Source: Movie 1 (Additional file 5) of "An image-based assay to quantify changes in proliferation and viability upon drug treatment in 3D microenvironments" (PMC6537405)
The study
The authors develop a microscopy and image-analysis assay that measures proliferation and viability of human melanoma cells treated with RAF and MEK inhibitors, in 2D dishes, in 3D collagen gels and in other culture formats.

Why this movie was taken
It documents one of the 3D culture preparations, in which isolated melanoma cells are suspended in a bovine collagen I gel and kept in culture for days before any drug is added. The caption says only melanoma cells; the related text uses A375, a human line with the BRAF V600E mutation. No drug treatment is mentioned for this movie. It is a single panel of greyscale transmitted-light images with no fluorescent marker; the exact contrast method is not stated. Cells lie at different depths in the gel, so many are out of focus. The printed clock runs from 0 h to 119 h over 120 frames, about 1 h apart. Scale bar 50 µm.

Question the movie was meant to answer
What happens over about five days to individual melanoma cells embedded in a 3D collagen gel?

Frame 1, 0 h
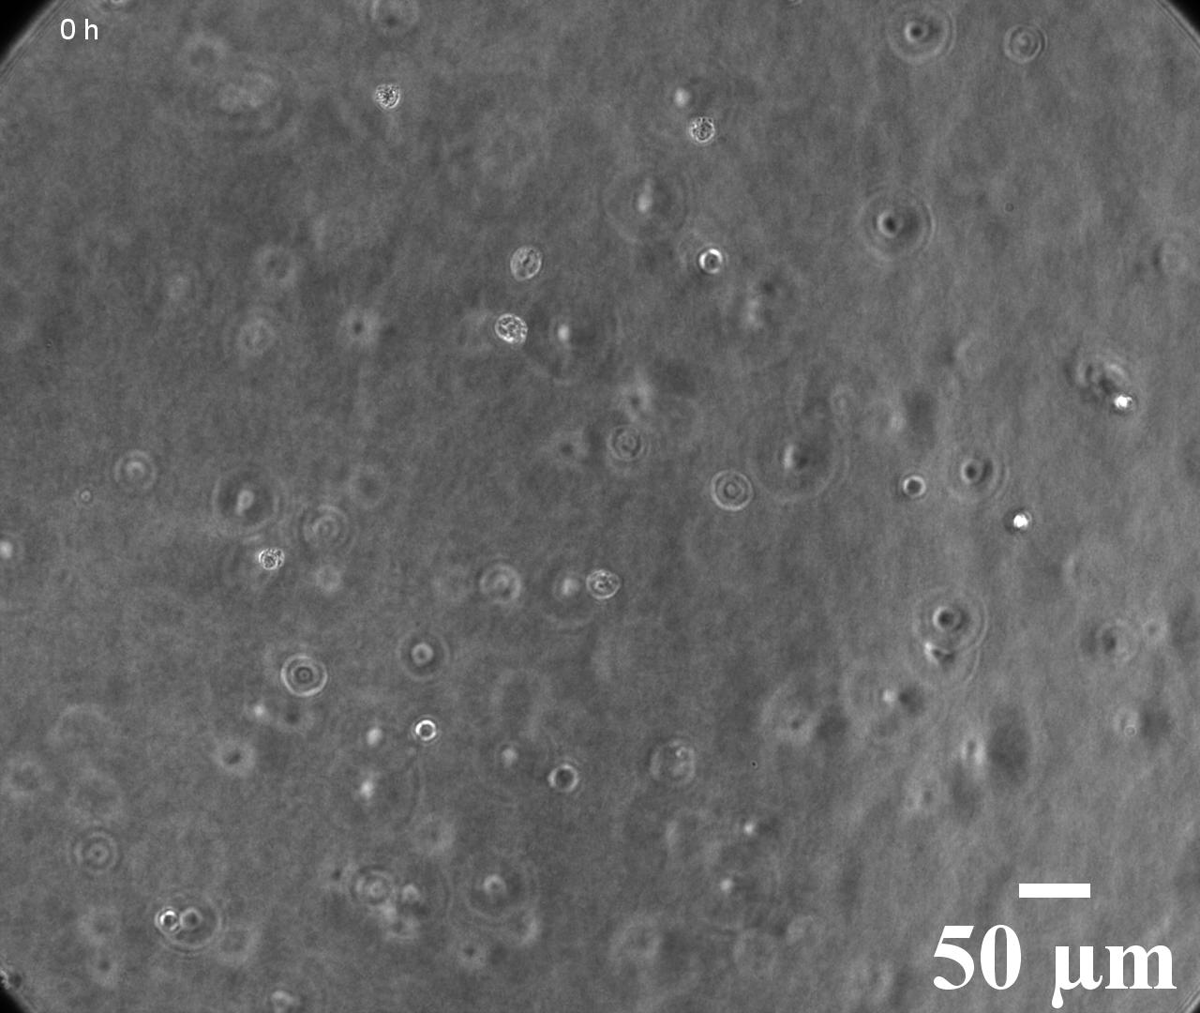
These are human melanoma cells, probably A375, suspended singly in a collagen I gel, a mesh of fibrils resembling the dermal matrix that invading melanoma meets. In A375, BRAF V600E signals without needing upstream RAS activation and keeps MEK and ERK active, driving cyclin D1 expression and entry into the cell cycle. From other work, such cells grip collagen through integrins such as α2β1, push out actin-based protrusions, pull on fibrils with actomyosin, and squeeze through pores or cut the mesh with proteases such as MT1-MMP. With no drug mentioned, the movie probes what this machinery does by default over five days: whether single cells survive, spread, migrate, or divide into colonies held together by the gel.

At 0 h the cells have not yet engaged the matrix visibly. Those in focus are round to slightly oval and granular, roughly 17–25 µm across, with no clear protrusions, as expected after detachment from a dish, when adhesions are lost and cortical tension rounds the cell. Most sit alone and at many depths, the ringed ones being out of focus, so the gel is holding them in suspension. A few lie close together, but could be true doublets or cells overlapping in depth. Some small, very bright bodies may be dying cells or debris; one frame cannot establish viability.

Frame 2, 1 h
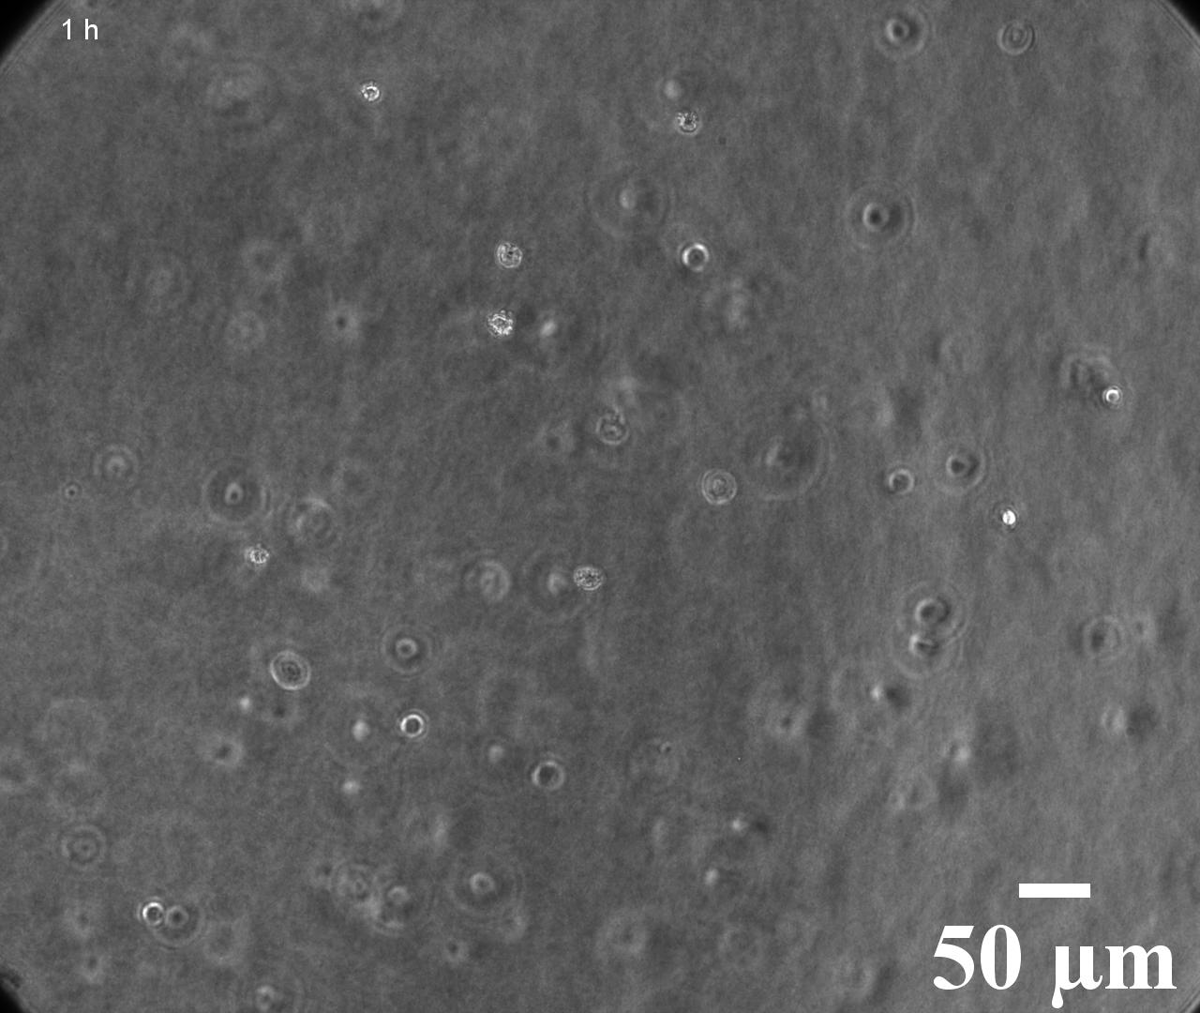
The melanoma cells remain single and essentially rounded after the first hour, with no convincing spreading, migration or division. Nearly all shift together by about 10 µm, including bright bodies that may be dead, so this is the gel settling or stage drift rather than crawling.

Several in-focus cells now have a rougher, more granular margin and look roughly a quarter narrower, and one of the two neighbours above the middle carries small bumps. That could be early cortical activity, with actomyosin contraction pushing out small blebs as integrins begin to engage collagen, but a small change in focus accompanies the drift and could produce part of the same look, so I would not call it an event yet.

A lag is expected: in other 3D collagen cultures, detached cells typically need hours to build adhesions and stable protrusions, and A375 cells in dishes double in roughly 12–17 h (PMC8167853), so one hour says little about proliferation or survival.

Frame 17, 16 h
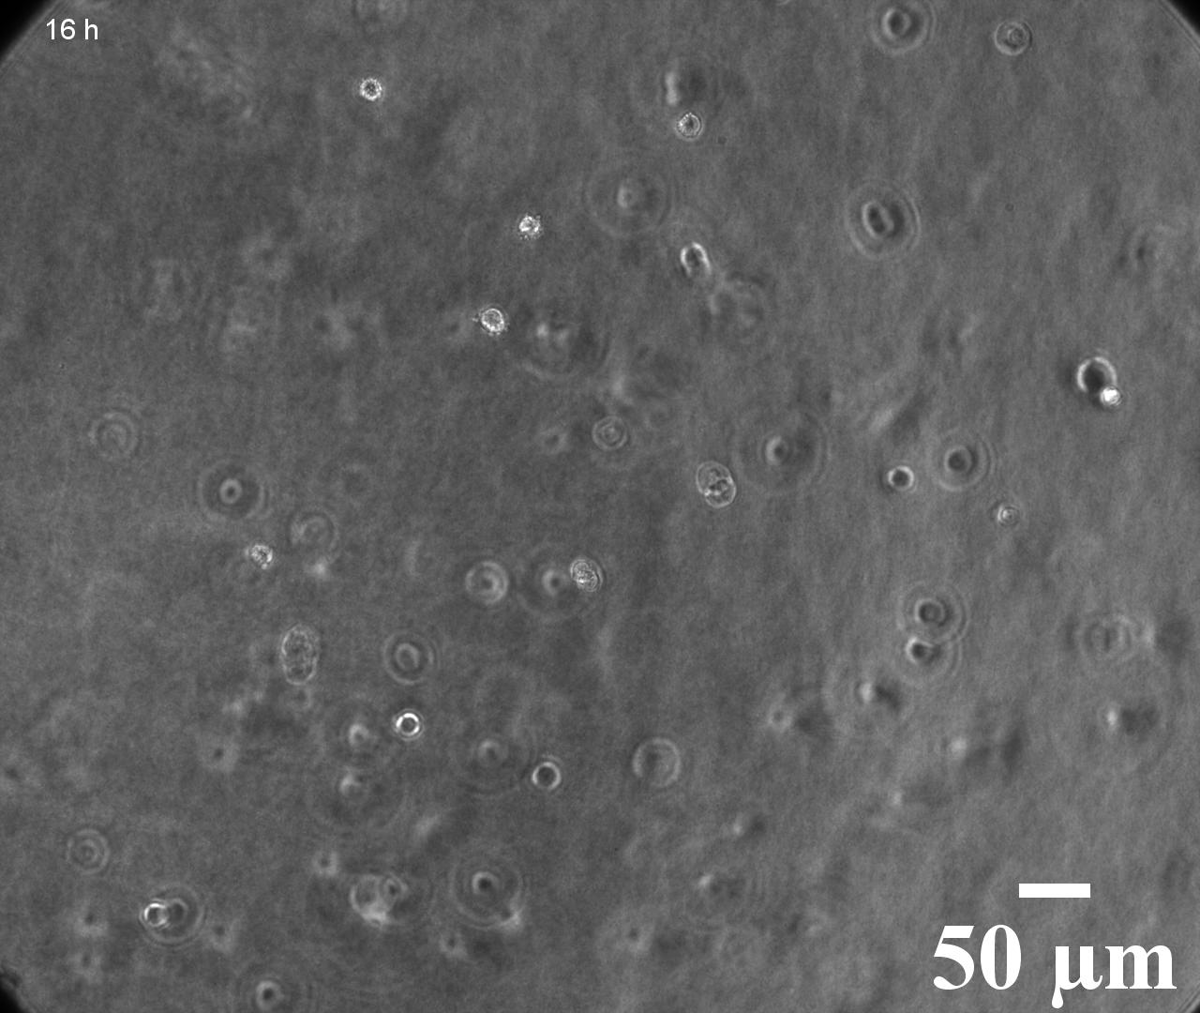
The melanoma cells are now dividing in place, the first clear sign that they are alive and cycling in collagen. The large oval cell and the concentric-ringed one near the middle are both round at 8 h and two-lobed by 11 h. At 16 h each is still a compact pair. A few out-of-focus cells also look doubled, less certainly.

Division needs no spreading first: none of these cells sends out a long protrusion. Constitutive BRAF–MEK–ERK signalling probably drives them through the cycle despite little visible spreading, while cortical actomyosin rounds them for mitosis and the gel keeps the daughters together.

Other cells stay single and small, with rough margins that persist, so focus alone no longer explains the texture; blebbing or early death could. One, above the middle, shifts about 25 µm relative to its neighbours, mostly between 4 and 11 h. That could be amoeboid crawling or passive displacement.

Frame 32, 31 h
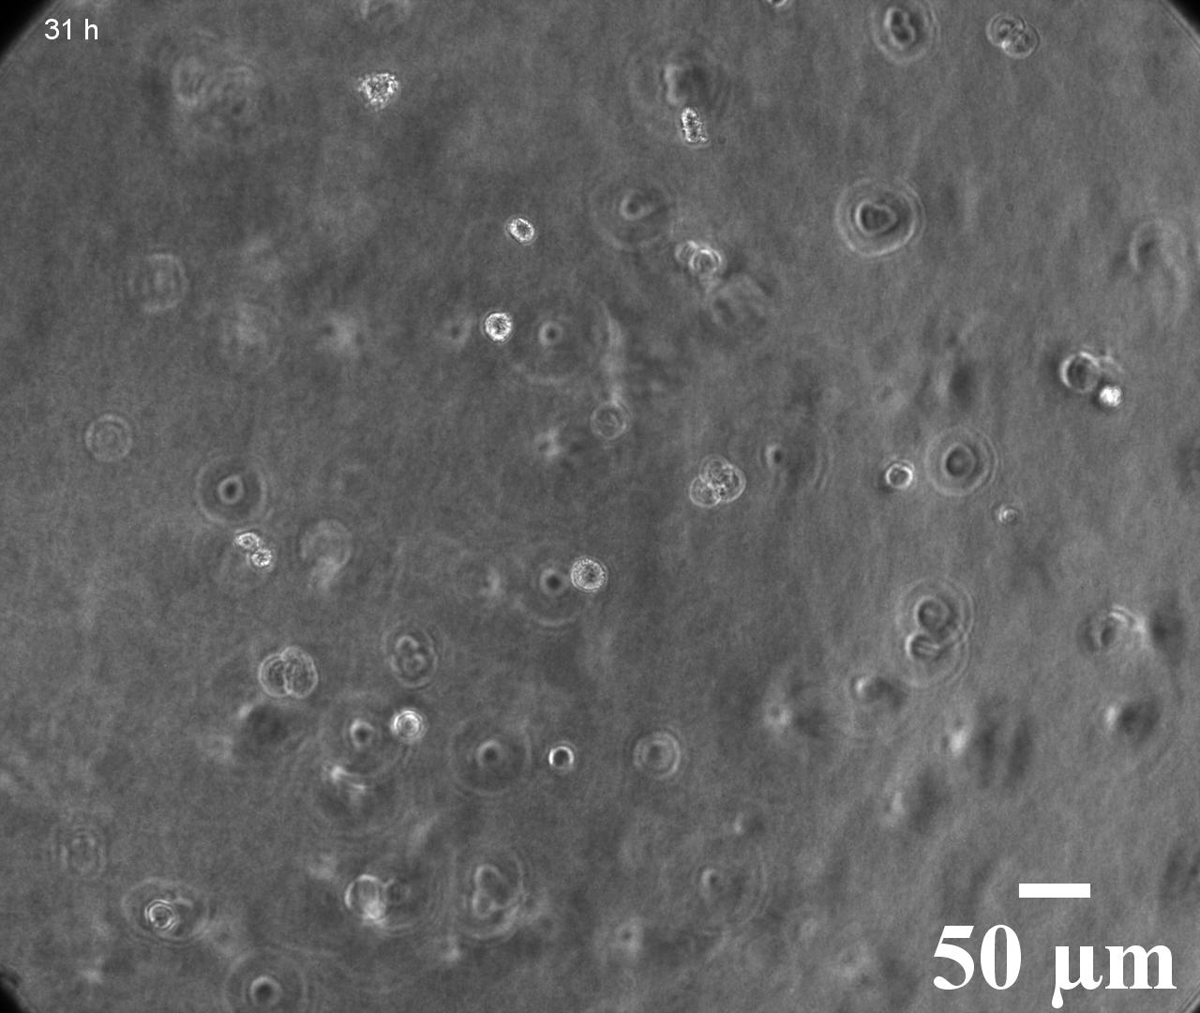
The melanoma cells are now moving from single cells to small clonal clusters, and some have entered a second round of division. The left pair, formed by 10–11 h, turns repeatedly and shows three bodies from 25 h; the middle pair rounds into two distinct neighbours by 24 h and shows at least three lobes by 30–31 h. If those extra bodies are new daughters, the cycles took about 15 and 19 h. A375 in dishes doubles in roughly 12–17 h (PMC8167853), so collagen is not strongly slowing these lineages.

Smaller, rough-margined cells divide too: the upper-left one becomes two-lobed at 19 h, the granular one above the left pair splits at 25 h, and one near the top at 30 h. Division now seems likelier than the early death I raised, because the resulting groups are larger, though blebbing could mimic some lobes.

Daughters stay touching, probably through gel confinement and cell adhesion. One rough cell above the middle instead stretches into a spindle with two short processes at 17–20 h, then rounds again by 22 h without dividing: the first visible grip on collagen, and a reversible one. One small round cell near the bottom shifts about 15 µm relative to neighbours without a visible protrusion, possibly by amoeboid movement, but most stay put.

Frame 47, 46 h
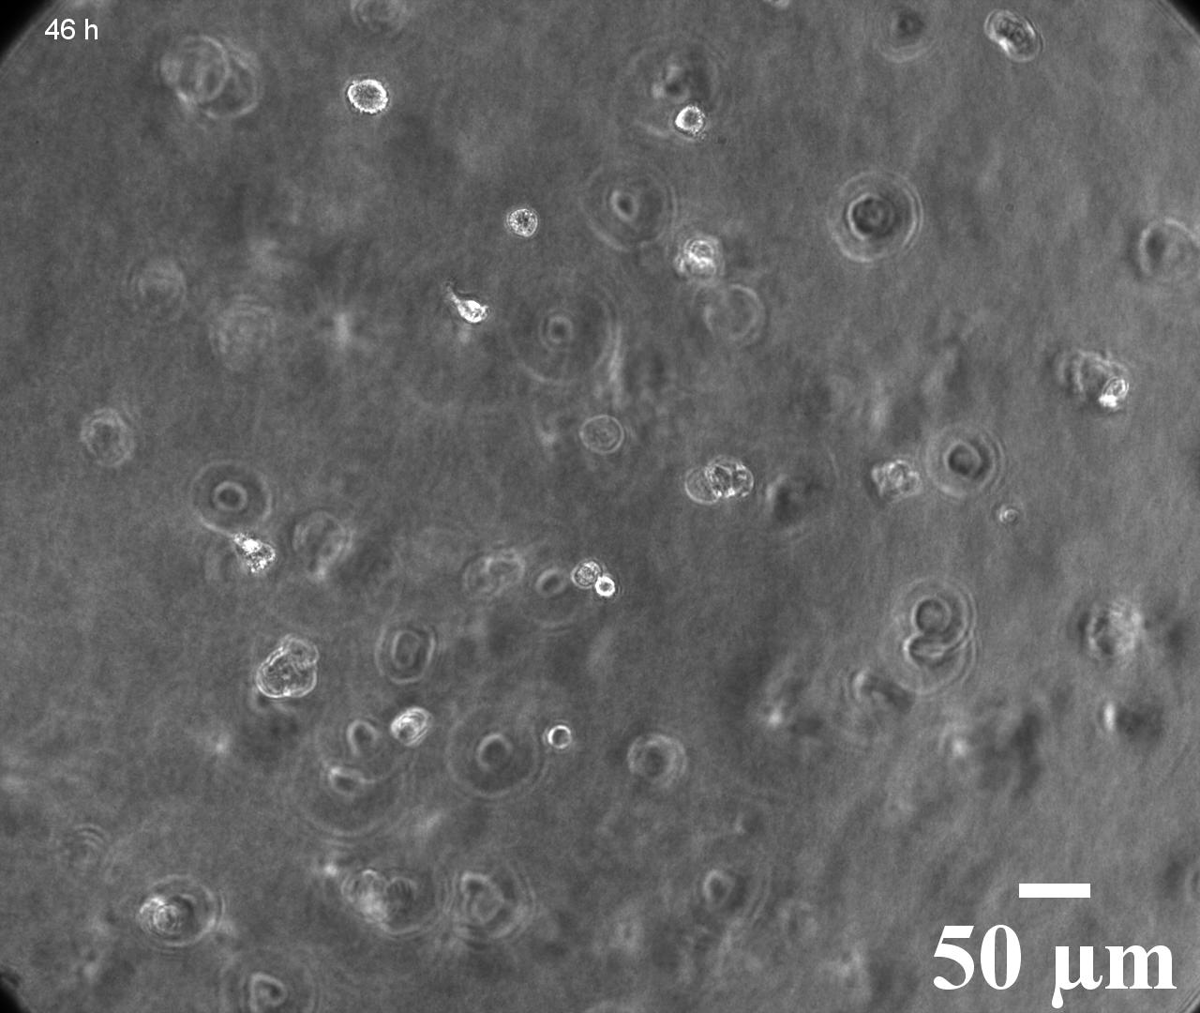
The melanoma cells now show two behaviours: most keep growing into compact clusters, while one repolarises into the matrix. The rough cell above the middle, briefly a spindle at 17–20 h, turns angular by 36–37 h and teardrop-shaped by 41 h, and its body ends about 20 µm along in the direction its tapered process points. That fits a leading protrusion pulling on collagen, with integrin grip and actomyosin, rather than passive drift; in A375M2 cells such elongation runs through Rac1 and WAVE2 (PMC2941746).

The middle cluster gains a fourth lobe by 32–33 h, supporting second-round division. The three bodies on the left lose their clefts by 33–34 h, reopen at 38–39 h and close again, perhaps through cell–cell adhesion or rotation.

The rough cell just below the middle splits between 35 and 36 h into unequal round bodies. Division is likely, but the smaller, brighter one could be a dying daughter or fragment.

The two small pairs near the top draw into single rounded bodies by 46 h. The upper-left one is then about 30 µm across against 19 µm before it became two-lobed, so it has grown and fits two compacted cells better than one cell that merely blebbed; the other has grown less, and is less certain.

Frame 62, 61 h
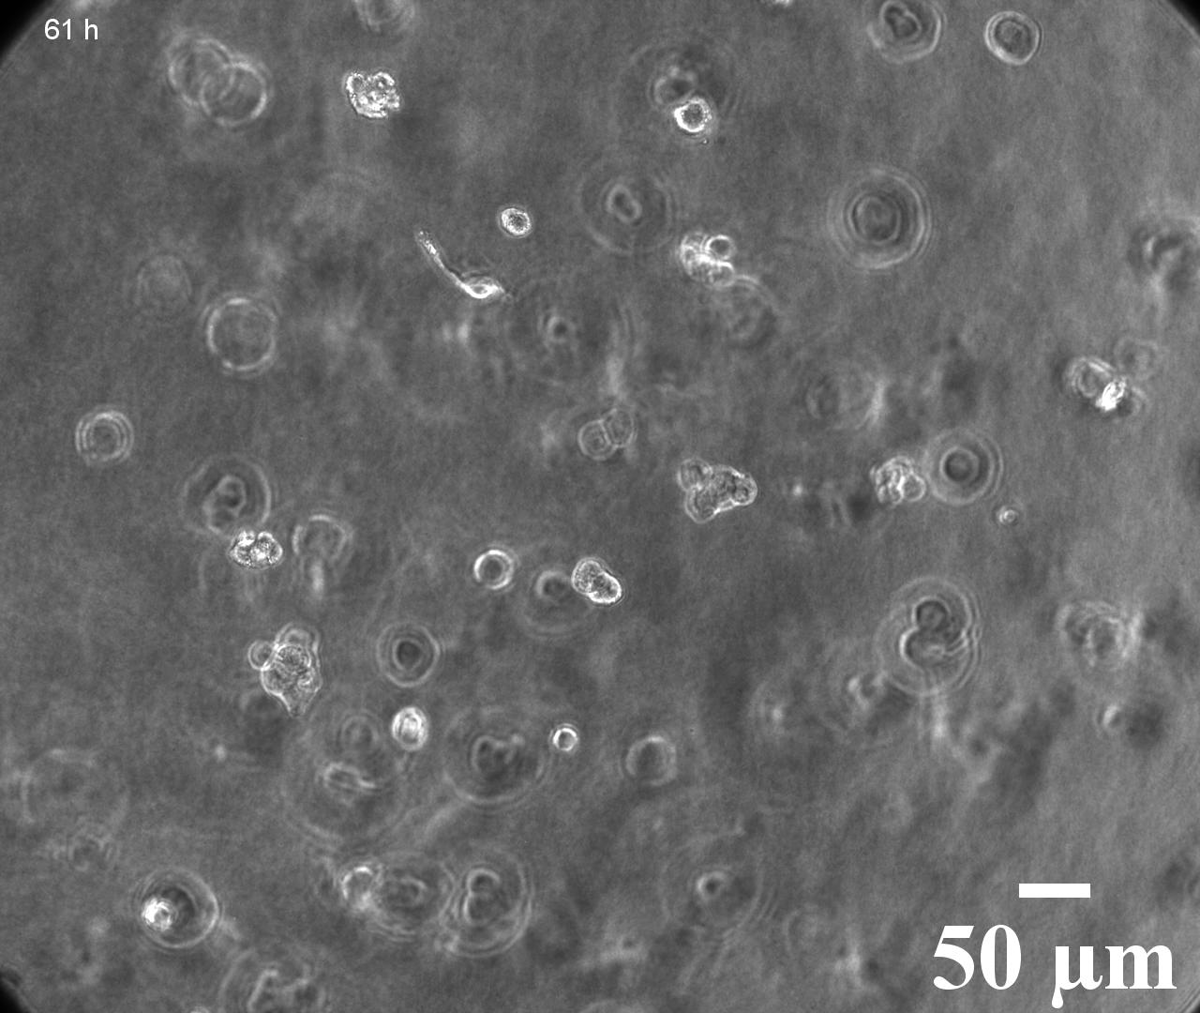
The melanoma cells are pushing both behaviours further. The polarised cell above the middle withdraws its process and rounds by 48 h, sprouts short projections at 51 h, and is bipolar by 54 h. By 61 h it spans about 75 µm, mostly in one long process, yet its body has moved only about 15–20 µm. Rounding without daughters suggests actomyosin retraction and renewed protrusion rather than mitosis: probably mesenchymal probing of the collagen, with little net migration.

Proliferation continues. The smooth round cell near the middle becomes a doublet between 56 and 58 h, so some cells divide much later than others. The large cluster on the left is smooth and compact at 48–51 h, three-lobed at 54 h and many-lobed by 56 h, probably through closely timed divisions, though loosened cell–cell contacts could also expose existing cells. The middle cluster also enlarges.

The small bright partner I suspected was dying becomes irregular, then matches its neighbour in a joined pair by 61 h, so it is more likely a viable daughter.

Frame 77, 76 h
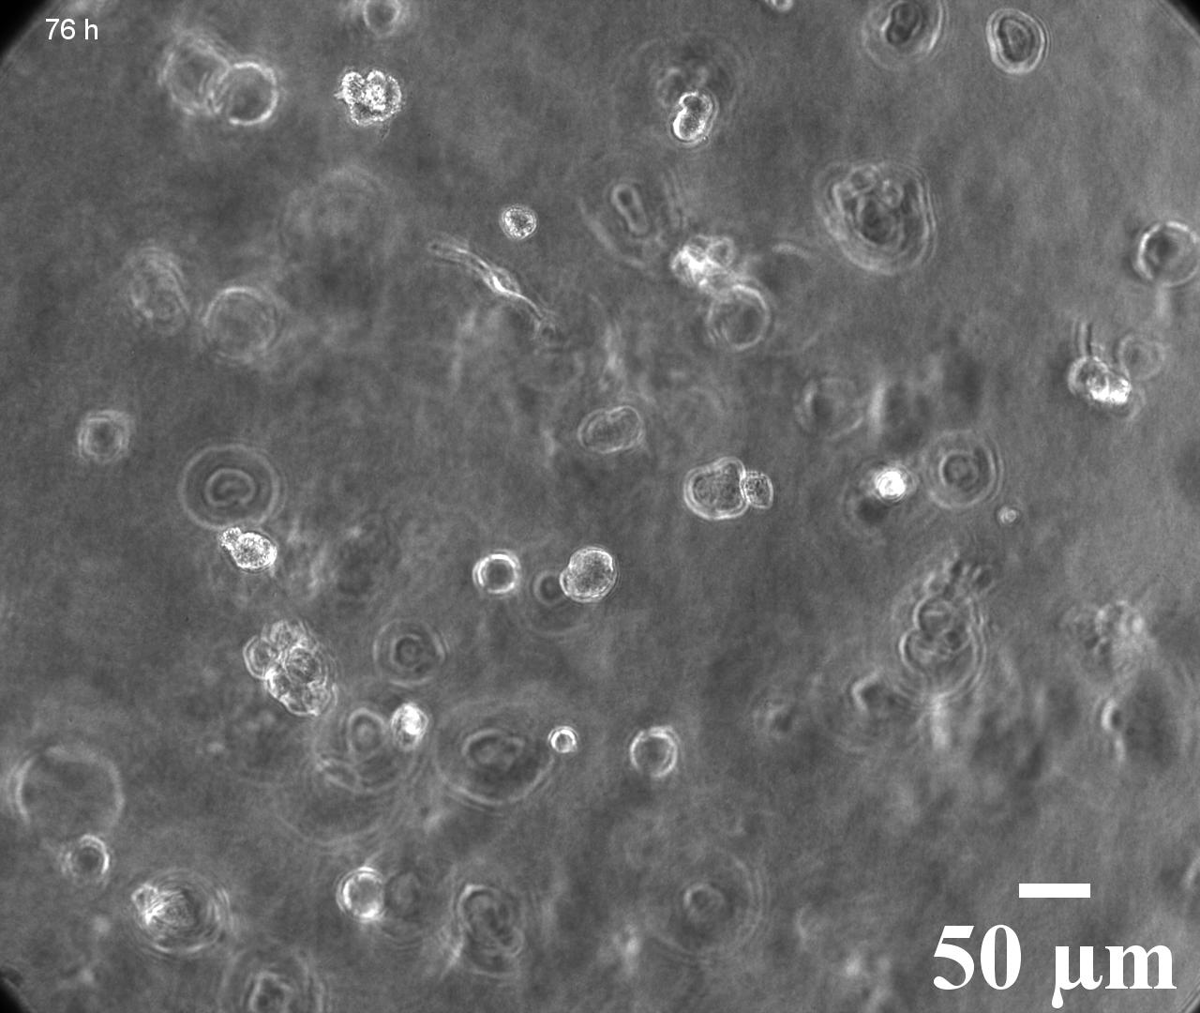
The melanoma clusters are remodelling as well as growing, with daughters tightening into shared, smoother bodies. The middle cluster progressively loses its clefts and by 74–76 h is one rounded mass with a small granular lobe beside it. Stronger cell–cell adhesion plus cortical tension would do this; A375 spheroids raise N-cadherin and have almost no E-cadherin (PMC10814891). The lobe could be a loosely attached, blebbing or dying cell. The pair below it also becomes a single rounded body. Lobe number therefore tracks adhesion as well as division, which weakens my reading of the left cluster's lobing as closely timed divisions.

Growth continues: the left colony's area rises by about a third over these 15 h. The body near the top that first paired at 30 h reopens into two lobes by 74 h, which is an existing small colony loosening rather than a fresh division. The granular cluster right of the middle condenses into one very bright body, possibly dying.

The polarised cell shortens by 64–66 h, branches at 68 h and is bipolar again by 71 h. It now spans about 100 µm, yet its body has shifted by less than 20 µm, consistent with repeated protrusion and retraction against collagen without efficient migration.

